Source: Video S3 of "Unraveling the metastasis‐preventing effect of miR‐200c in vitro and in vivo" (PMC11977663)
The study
The authors change miR-200c expression in two human breast cancer cell lines, MCF7 and MDA-MB 231, and test its effect on metastasis in mice and on several kinds of cell migration in culture.

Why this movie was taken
It is part of the scratch (wound) assays. It shows MCF7 cells, an epithelial Luminal A line, in which miR-200c was knocked out with TALENs (KO 200c); wild-type MCF7 cells, which express miR-200c, are the comparison, filmed separately. A confluent layer was scratched to make a free area. Nuclei are labelled with the live DNA dye siR-DNA (1 µm in the caption, meaning 1 µM; red). Single panel, confocal microscope, 10x objective. The caption gives 14 to 24 h after the scratch; the methods give one frame per 5 min, but the file has about 103 frames, which does not exactly match 10 h. No clock, scale bar or label is printed, so the genotype rests on the caption.

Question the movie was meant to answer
How do the edge of the cell layer and individual nuclei behave next to the free area during this period?

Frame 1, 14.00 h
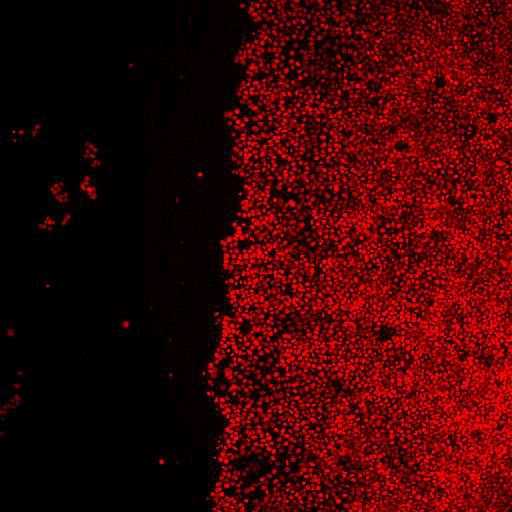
This is an epithelial sheet of MCF7 breast cancer cells in which, according to the caption, miR-200c has been knocked out. MCF7 cells normally hold to one another through E-cadherin junctions. After a scratch, cells at the new margin extend lamellipodia and pull on the neighbours behind them, so the sheet tends to advance as a unit. In other epithelial cells, miR-200c represses ZEB1 and ZEB2, which silence E-cadherin, so its loss could loosen adhesion. Earlier MCF7 knockout clones, however, kept their E-cadherin and showed no ZEB activation, yet tended to migrate further and faster (PMC5931999), and they made more of the actin crosslinker filamin A (PMC6867627). A more motile but still coupled sheet is therefore as plausible as a scattering one. siR-DNA marks only DNA, so protrusions and junctions are invisible and the true cell edge probably lies slightly ahead of the first nuclei.

At 14 h the sheet is still cohesive, with a continuous, gently uneven margin of shallow bulges and no long fingers or stream of escaping cells. Nuclei are larger and more widely spaced near the margin than in the crowded interior, which fits cells spreading toward free space, though uneven seeding could contribute. Small clusters of nuclei out in the free area are probably islands the scratch missed, and the isolated bright spots may be rounded or dying cells. A single frame cannot show whether the margin is moving.

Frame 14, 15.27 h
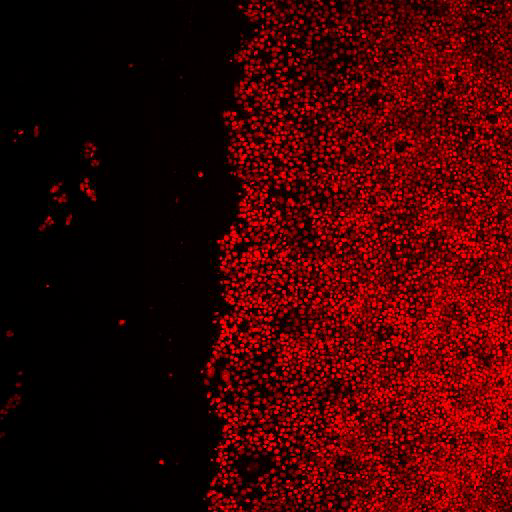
The knockout sheet is creeping into the free area as one body, and the movement reaches far behind its edge. Over 13 frames, about 65 min at the stated 5 min per frame, most of the margin gains up to roughly one nuclear diameter, while fixed specks in the free area stay put, so this is cell movement and not stage drift. Cells about 16 nuclear diameters behind the margin also shift outward, a little over half as far as those at the front, so the layer follows its edge instead of shedding it. The existing bulges keep their shape and their neighbours, and no nucleus clearly detaches. Junctions probably still couple the cells despite miR-200c loss; lamellipodia presumably pull the front, but siR-DNA cannot show them.

Inside the layer, one gap away from the margin becomes less distinct while others persist, suggesting local rearrangement or spreading. In the free area, the island nuclei shift and change shape but the groups stay in place, so they are alive yet have no net direction. One isolated nucleus moves slightly under one diameter away from the sheet, perhaps a lone motile cell. Without the wild-type movie, none of this can be assigned to miR-200c loss.

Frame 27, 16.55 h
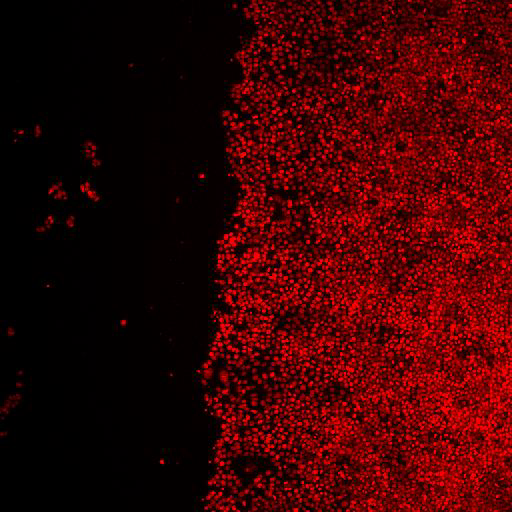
The knockout sheet keeps creeping forward as a coupled layer, and no faster than before. Over the same number of frames the front gains roughly half a nuclear diameter along much of its length and up to about one in places, while fixed specks in the free area hold still. Cells well behind the front still move outward, by less the deeper they lie. Two unusually large nuclei at the lower bulge, perhaps polyploid cells, move outward with their smaller neighbours, which suggests that the cells are carried together. No finger forms and no nucleus clearly escapes.

Inside the crowded layer, small round gaps both close and open, with no clear net filling, so cells there probably rearrange locally as the layer shifts. Closer to the front, some sparse patches persist, and their nuclei remain widely spaced. This fits a front that stretches the cells behind it, though a change in focus could also dim nuclei.

The islands remain in place; in one, two parts that had drawn slightly apart come back together, so its cells still stay with one another. Isolated nuclei now barely move, and some shift slightly toward the sheet, which weakens my earlier reading of a lone cell migrating away.

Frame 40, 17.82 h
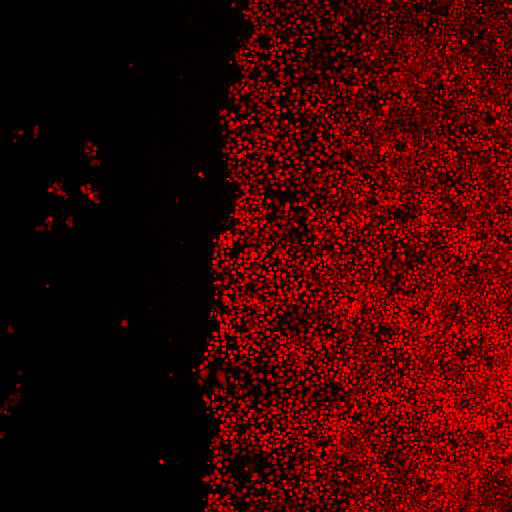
The knockout sheet continues its coupled advance, and this is its fastest stretch so far. The middle bulge gains about two thirds to nearly one nuclear diameter, and the recess above it advances too, by roughly half a diameter or more; only parts of the uppermost and lower margin lag. The movement again reaches deep, with cells about 16 nuclear diameters behind the front moving roughly two thirds as far. Fixed specks hold still, so this is cell movement. Leading cells probably differ in traction or in the drag from cells behind them, yet no finger forms and no nucleus clearly breaks away.

At the lower bulge, the outer large nucleus travels outward by about two thirds of a typical nuclear diameter and the inner one by less than half, and a sparse patch widens around them. Their cells are probably spreading or being stretched, although focus could also dim the neighbouring nuclei.

Behind the front, other sparse patches persist, and one small gap becomes clearer near the upper margin. Deeper in, some gaps fade while other areas become dimmer, so cells probably rearrange both ways, although dim nuclei may simply have left the focal plane.

The islands shift internally without dispersing, so the knockout cells there also stay grouped, with or without intact junctions.

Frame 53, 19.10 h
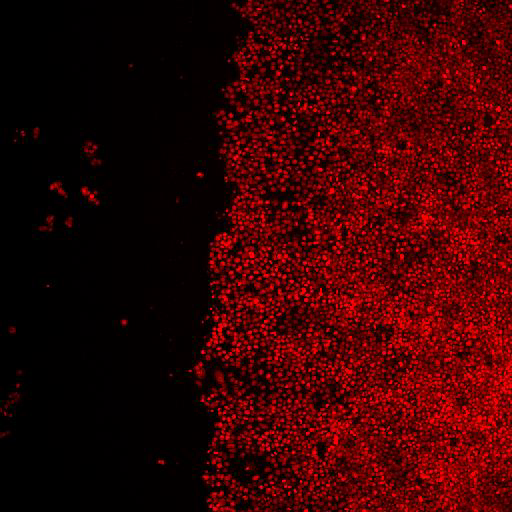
The knockout sheet keeps its slow, coupled advance, and the front shows no sign of breaking up. The upper bulge and the middle bulge each gain up to about one nuclear diameter, and the recess between them moves forward by about half a diameter, up to one in places, so the concave stretch keeps pace with the bulges. The lowest margin barely moves after advancing earlier. Slow stretches may therefore be temporary lags, perhaps from changing traction or drag, rather than fixed follower sites.

At the lower bulge, the outer large nucleus moves outward by slightly less than a typical nuclear diameter, while the inner one shifts less. The distance between them grows and the sparse patch around them widens, which suggests that the cells there are being stretched, with the junctions unseen. No nucleus clearly leaves the sheet.

Deeper in the lower layer, a small gap opens, while the sparse patches behind the front remain. Local rearrangement or loss of a cell could explain it. The islands stay grouped, and one has pulled together into a bent row, so even these knockout cells show little tendency to scatter.

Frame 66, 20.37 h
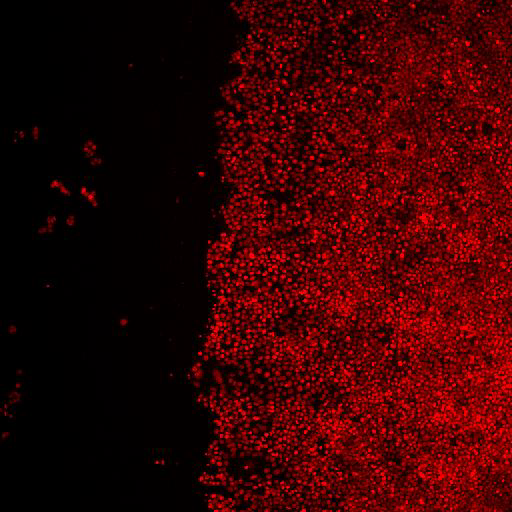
The knockout sheet keeps moving into the free area, slightly more slowly, with its cells still coupled. The recess above the middle bulge gains half to one nuclear diameter and the middle bulge about half. The topmost edge advances by about one diameter while the notch just below it hardly moves, and the lowest margin still lags. Neighbouring stretches therefore advance unevenly without separating, which may reflect local differences in traction or drag.

Both large nuclei shift outward by a little under half a typical nuclear diameter. They keep the wider spacing they had reached, so the cells between them are not being stretched further.

In the lower layer, the newly opened gap has largely filled, while a sparse patch behind the middle margin becomes more distinct. Neighbours probably spread or shift locally, though focus could contribute.

In the free area, one isolated bright body near the lower margin elongates and resolves into two close spots at about 19.1 to 19.2 h. It had stayed compact and nearly motionless for hours before, which is longer than a normal mitosis would last, so fragmentation of a dying nucleus or release from a prolonged mitotic arrest seem likelier than an ordinary division; DNA label alone cannot decide. The islands stay grouped.

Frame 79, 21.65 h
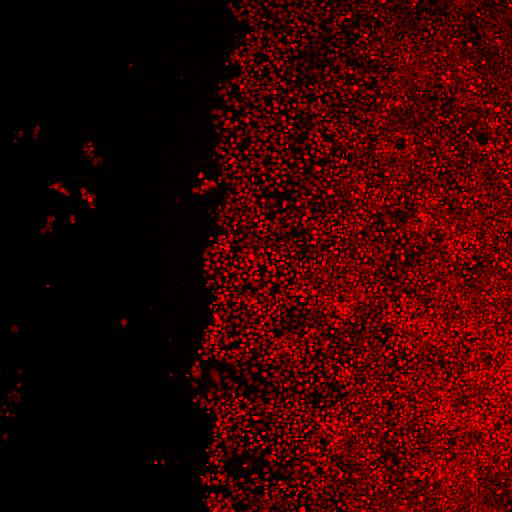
The knockout sheet keeps up its slow, coupled advance, but a new cell group now sits just ahead of the front. Several bright nuclei appear beside an isolated body, off the recess above the middle bulge, between two consecutive frames at 20.67 and 20.76 h. They gather into a compact cluster by about 21.1 h, then largely stay put. The sheet gains well under one nuclear diameter over the whole interval, and no matching hole opens at its edge, so these nuclei cannot plausibly have crawled out. A floating clump settling from the medium is likelier, and it should not be counted as scattering caused by miR-200c loss. Whether its cells are viable or attached cannot be judged from DNA label.

The upper and middle bulges gain about a third to half a diameter, while the lowest margin barely moves and the two large nuclei shift only slightly. The sparse patch around those nuclei widens further, and a gap behind the recess stays open. The older islands remain grouped, and the paired spots near the lower margin stay unexplained.

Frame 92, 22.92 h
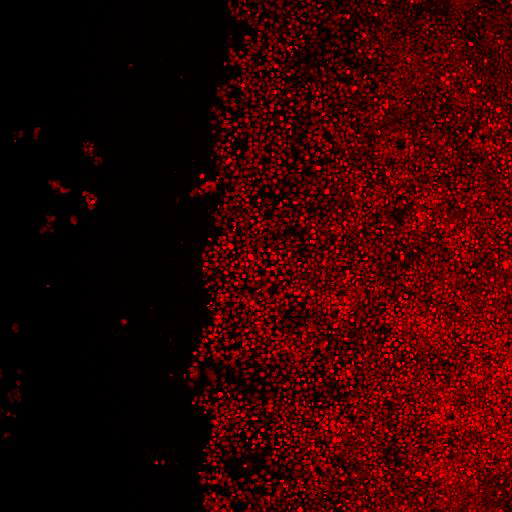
The knockout sheet keeps its coupled advance, with no sign of speeding up or scattering. The front is now slower than at the start: the upper bulge gains about a third of a nuclear diameter, the middle bulge and lowest margin about as much or less, and the lower bulge about half. Cells about 16 nuclear diameters behind move nearly as far as those at the margin, so the layer is still following and may even be closing up on its own front. Fixed specks hold still. Both large nuclei move outward with the lower bulge, the inner one further than the outer, so the distance between them shrinks again and their earlier separation was not lasting. The inner nucleus also dims, possibly through a focus change.

The cell group off the recess stays nearly in place as the margin reaches it, so the sheet meets the clump rather than the clump joining by its own migration. Whether the cells form junctions is unseen.

Behind the front, small gaps become clearer near the upper bulge and the one behind the recess shrinks, while one deep round gap disappears and another persists. Neighbours probably rearrange locally as the front moves, although focus could contribute. The islands turn and shift slightly but stay grouped.

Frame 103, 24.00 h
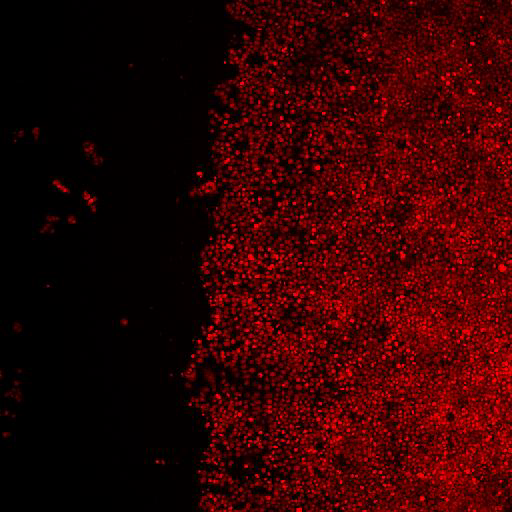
The knockout sheet finishes the period still cohesive but advancing more slowly than at the start. Much of the margin gains only about a quarter of a nuclear diameter in the last 11 frames, the lower bulge about half, with little change at the uppermost edge, while fixed specks hold still. At the lower bulge, the outer large nucleus moves about two thirds of a diameter and the inner one about a third. Their spacing has varied both ways, so it shows no progressive separation.

Behind the front, the sparse patch near the lower margin partly fills, the gap behind the recess shrinks again and one deep round gap becomes less distinct, while another persists. Neighbours probably spread locally, though focus could contribute. In the free area, two islands rearrange into more elongated groups without dispersing, and the clump at the recess stays nearly in place.

Across the movie's 103 frames, about 8.5 h at 5 min per frame, losing miR-200c has not produced visible scattering; the margin has gained only a few nuclear diameters, without fingers. Whether that is faster or looser than wild type needs comparison with the wild-type movie and replicates.

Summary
MCF7 cells in which miR-200c has reportedly been knocked out move into the free area as a coupled sheet. In other epithelia, leading cells pull with lamellipodia and E-cadherin junctions pass the force back. siR-DNA shows neither, so that mechanism is inferred.

At 14 h the margin is continuous, with shallow bulges and nuclei more widely spaced than in the crowded interior. By the end it has gained about three to five nuclear diameters along most of its length and about one and a half to three at its two ends, fastest in the first half and more slowly later, with no fingers. Fixed specks rule out stage drift. The flow reaches deep: cells about 20 nuclear diameters behind the margin move about half as far as those at it. Gaps open and close, probably as neighbours rearrange, though focus could contribute. Most islands in the free area reshape without dispersing; one at the field edge looks looser from 19 h on. Between the frames at 20.67 and 20.76 h a cell clump appears ahead of the front, probably settling from the medium, and the advancing sheet reaches it by 22.9 h.

The label times spread the file over 10 h. Its frames match, one for one, part of the 121-frame trajectory movie of the same field, which fits 14 to 24 h at 5 min per frame, so this file probably covers about 8.5 h (14.25 to 22.75 h).

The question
The movie answers the descriptive question. The margin advances slowly and together: the 14.00, 19.10 and 24.00 h frames show the same bulges displaced outward. Edge nuclei mostly move with their neighbours, as the two large nuclei at the lower bulge show throughout, and none clearly escapes. The clump in the 21.65 h frame should not be counted as escape.

In the wild-type movie, measured where it is bright enough, cells at the front move outward about four fifths as far over the same number of frames. The clearer difference lies behind: wild-type movement has almost died out about 20 nuclear diameters in, where knockout cells still move at half the front's pace. Loss of miR-200c may thus mobilise more of the layer rather than loosen its edge, but this is one movie of each, and starting density or layering could differ. Protrusions, junctions and the true cell edge are invisible. Earlier MCF7 knockout clones also tended to migrate further and faster, with unchanged E-cadherin (PMC5931999).

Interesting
First, the deep flow. Cells far behind the knockout margin could be pulled through junctions, crawl actively, or be pushed by crowding. I am fairly sure of the flow in this movie, less sure that the difference from wild type is caused by the genotype. Traction and E-cadherin imaging in replicate scratches of matched density, with miR-200c restored, would test it.

Second, two very large nuclei travel at the lower bulge without falling behind, while a sparse patch widens around them. They could be polyploid, widely spread cells that keep pace with the sheet. Their size shows from the first frames, but ploidy is a guess, and flattening, overlap or defocus could mimic it. DNA content measurement and a membrane label would decide; a lower dye dose would check for dye effects on division.

Third, most islands rearrange, and one pulls into a row from about 19 h, yet they stay grouped. Unchanged E-cadherin, as reported for earlier knockout clones, could explain this. I am fairly sure of the grouping but not of the cause. E-cadherin imaging and blocking, beside wild-type islands, would test it.

